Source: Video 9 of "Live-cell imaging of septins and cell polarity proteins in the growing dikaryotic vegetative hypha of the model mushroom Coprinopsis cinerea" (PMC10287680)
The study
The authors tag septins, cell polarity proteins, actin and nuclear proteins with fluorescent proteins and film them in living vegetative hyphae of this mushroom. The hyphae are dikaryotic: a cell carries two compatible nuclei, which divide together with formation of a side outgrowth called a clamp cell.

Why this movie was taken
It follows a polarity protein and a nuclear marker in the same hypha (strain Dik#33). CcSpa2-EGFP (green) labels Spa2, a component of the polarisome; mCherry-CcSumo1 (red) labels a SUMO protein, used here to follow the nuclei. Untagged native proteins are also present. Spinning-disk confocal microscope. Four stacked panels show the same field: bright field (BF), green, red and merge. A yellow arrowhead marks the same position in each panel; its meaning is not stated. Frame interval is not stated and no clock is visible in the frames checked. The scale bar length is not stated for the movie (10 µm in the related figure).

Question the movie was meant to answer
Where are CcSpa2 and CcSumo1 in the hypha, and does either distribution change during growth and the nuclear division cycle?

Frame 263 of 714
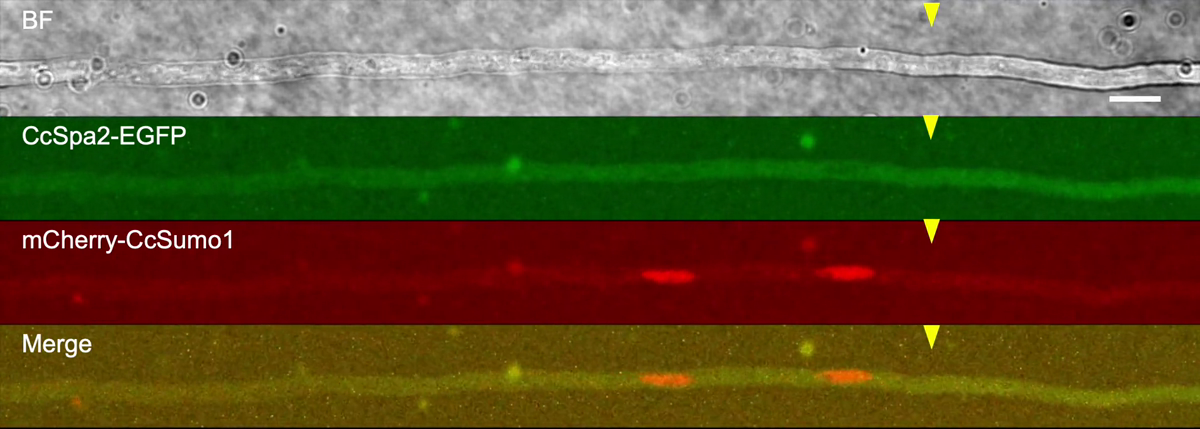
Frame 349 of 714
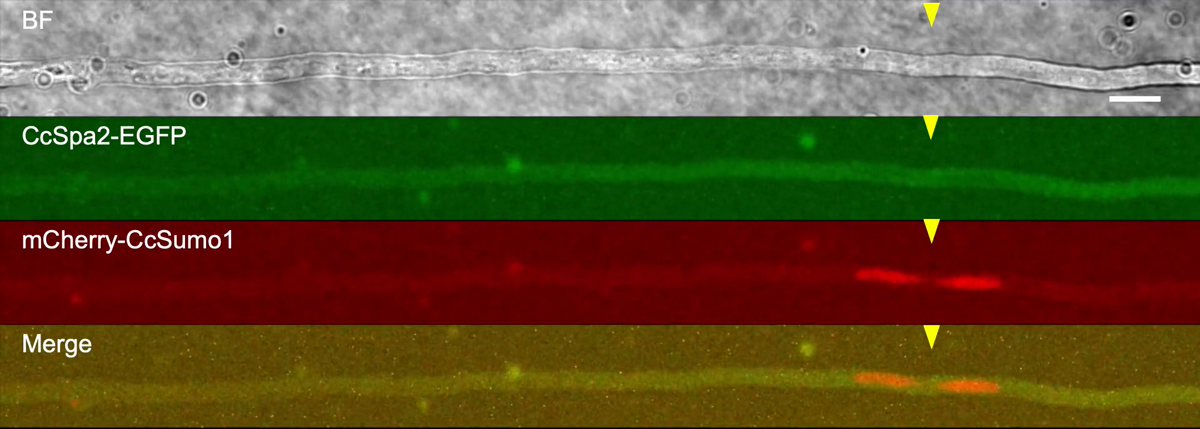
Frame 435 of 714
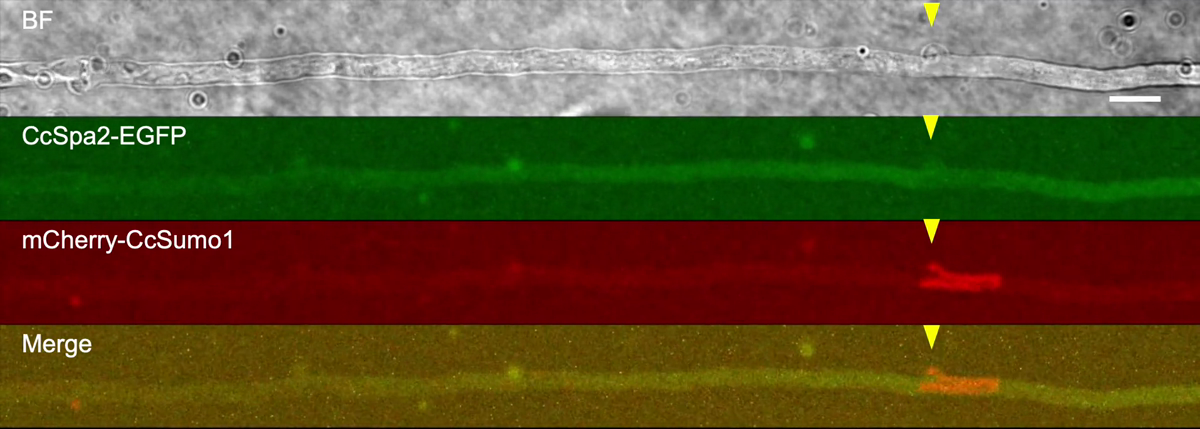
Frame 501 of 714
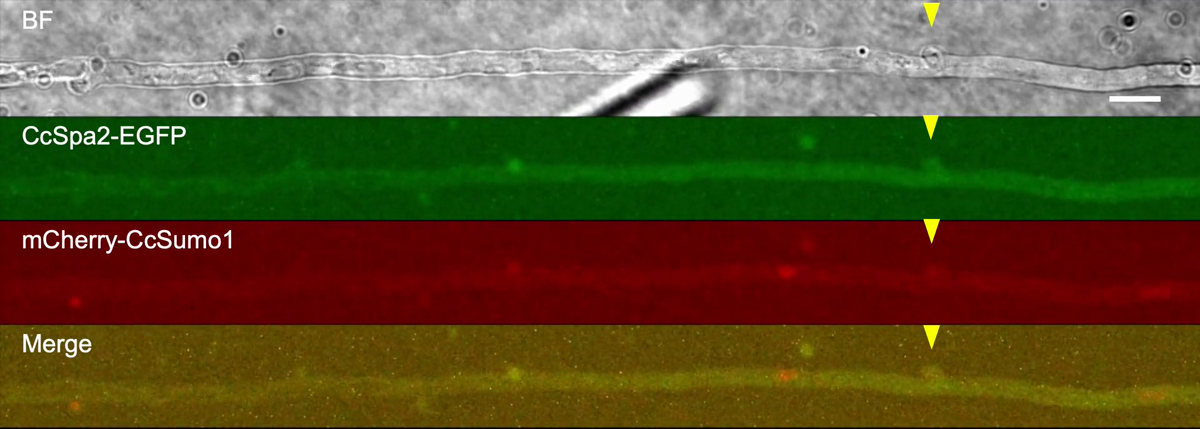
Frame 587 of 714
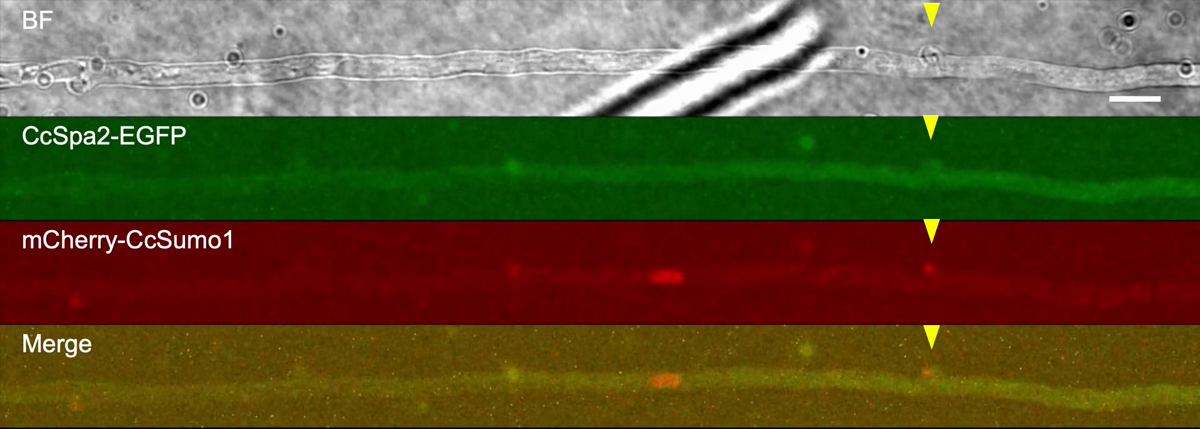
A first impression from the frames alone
SUMO leaves the nuclei before the Spa2-poor zone fills in: possible two-step opening of the nuclear barrier. CcSumo1 drains from both nuclei in about two minutes (441-453), while the local weakness of CcSpa2 fades only a few minutes later. If both report the same barrier, a small protein escapes before a larger one can enter, which would fit graded pore opening before wider envelope permeability. Loss of SUMO conjugates from chromatin or active export could also release SUMO without any opening. The staging is inference; the order comes from the frame-by-frame notes.

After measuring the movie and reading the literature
SUMO leaves fungal nuclei minutes before Spa2 enters
In the one dividing mushroom cell filmed with both labels, a small nuclear protein (SUMO) disperses in about two minutes while the nuclear area stays dark for a large cytoplasmic protein (Spa2) for some minutes more; the reason was not tested.

The tests that would decide the mechanism, inert probes of graded size with an envelope or pore marker, do not exist in these files, and the only size comparison available went against a simple small-before-large opening. What stands is the order, in one mitosis.

When the two nuclei gather beside the young clamp they are bright with SUMO and dark for cytoplasmic Spa2. With 20 s acquisition, nuclear SUMO halves near frame 444 and is nearly at cytoplasmic level by 453. Red rises elsewhere in the hypha, so at least part of the protein disperses. In the same pixels Spa2 stays flat (22.0, 22.4, 22.2, 22.3, 21.7) and rises only from about frame 460, half-recovering at 463-472: a lag of roughly four to six minutes. Saturation, bead focus and crosstalk do not explain it. The lag is less clean than that sounds: the ratio to the flanks jumps at 453 because the flanks dim, dip area falls somewhat early, and the final level exceeds the flanks.

Companion movies show the parts separately. In Movie 10 (one cell), Sumo2 leaves one nucleus an acquisition before the other, histone then becomes compact, and daughters separate about five to six acquisitions after loss. SUMO loss thus precedes anaphase. In Movie 3 (one cell), two septins fill a nuclear zone that keeps its outline and stay mixed for about three minutes before small dark daughters appear; Movie 2 shows filling by eye. Large proteins therefore probably gain access to the dividing nucleus.

Why SUMO goes first is untested. SUMO is held by conjugation and import, and losing either could empty the nucleus through ordinary pores. Septins, expected to form larger assemblies than Spa2, seem to mix in earlier relative to daughter separation, the wrong way for a size ladder, although in different cells. Dark traces that run on into the daughters suggest that some late 'filling' is departure.

The paper reports SUMO loss at 1:02:00 and, in other strains, loss of septin-dark areas, and leaves open whether mitosis is open. Fig. 3a stops when SUMO is gone. Early escape of a nuclear marker through partly dismantled pores is known in Dictyostelium. What is left as new is the order and lag in one Coprinopsis cell; staged permeability is one reading, which I put at 0.2.

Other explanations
The readings overlap, so the probabilities do not sum to 1.
1. SUMO freed by deconjugation or lost import, leaving through ordinary pores, no opening at the first step (about 0.4). For: mCherry-Sumo is about 38 kDa by calculation from the lengths; in Movie 10 H1 condensation begins about when Sumo2 goes. Against: nothing decisive; it does not by itself explain Spa2 entry. In Movie 10 one nucleus loses Sumo2 an acquisition before the other (138 to 56 at frame 260 while the other is 139): the switch is per nucleus, compatible with rivals 1 and 2.
2. Size-graded opening, small before large (about 0.2). For: order and lag in 1 cell. Against: SUMO is not inert; septin timing is in the wrong direction.
3. A single opening at SUMO loss, with Spa2 slow because bound, in large assemblies or kept out by a spindle matrix (about 0.25). For: septins fill sharply, Spa2 gradually; ratio jump at 453. Against: absolute green flat to 454-459.
4. The Spa2-dark volume shrinks or leaves with the daughters and does not fill (about 0.3 as main cause of the late part). For: dark traces into daughters; early fall in dip area. Against: width stays 54-67 px to 461; septins fill without shrinkage in Movie 3.
5. Focus, bleaching or crosstalk (about 0.05). Reference bead drifts only from 134 to 124; red falls with green unchanged. The dimming flank is unexplained.

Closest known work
Nearest opened: PMC10287680 (source): SUMO loss and loss of the septin-dark area, in separate strains, taken to suggest envelope opening. New here: the two signals compared in one cell, with SUMO first by minutes.
PMC10216430 (opened in passages): in Dictyostelium NLS-TdTomato (~60 kDa) escapes in prophase by partial pore disassembly with membranes persisting, said to resemble A. nidulans. Same: nuclear content leaks early without membrane loss. Differs: organism, a dedicated permeability probe and pore markers.
Abstracts only: PMC8834467 (Dictyostelium pores), PMC10355831 (C. elegans stepwise pore disassembly), PMC6392335 (Cryptococcus envelope breakdown). Recalled, not opened, leads only: starfish oocyte two-phase entry of dextrans; U. maydis open mitosis.

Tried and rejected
Red saturation or focus as cause of the SUMO drop: rejected. Crosstalk: rejected, green flat while red falls about fourfold. Condensed chromatin as cause of the wide dip: unlikely, but judged from H1 in a different cell, with blob areas that depend on a brightness threshold. A common anaphase clock across Movies 3, 9 and 10: dropped as too loose; the rear daughter in Movie 9 is unclear before SUMO returns, and cell, microscope and interval differ. Movie 10 distances: not used, no scale bar found automatically. Movies 1 and 13: no time course attempted beyond sparse frames. Movie 2: daughters not followed.

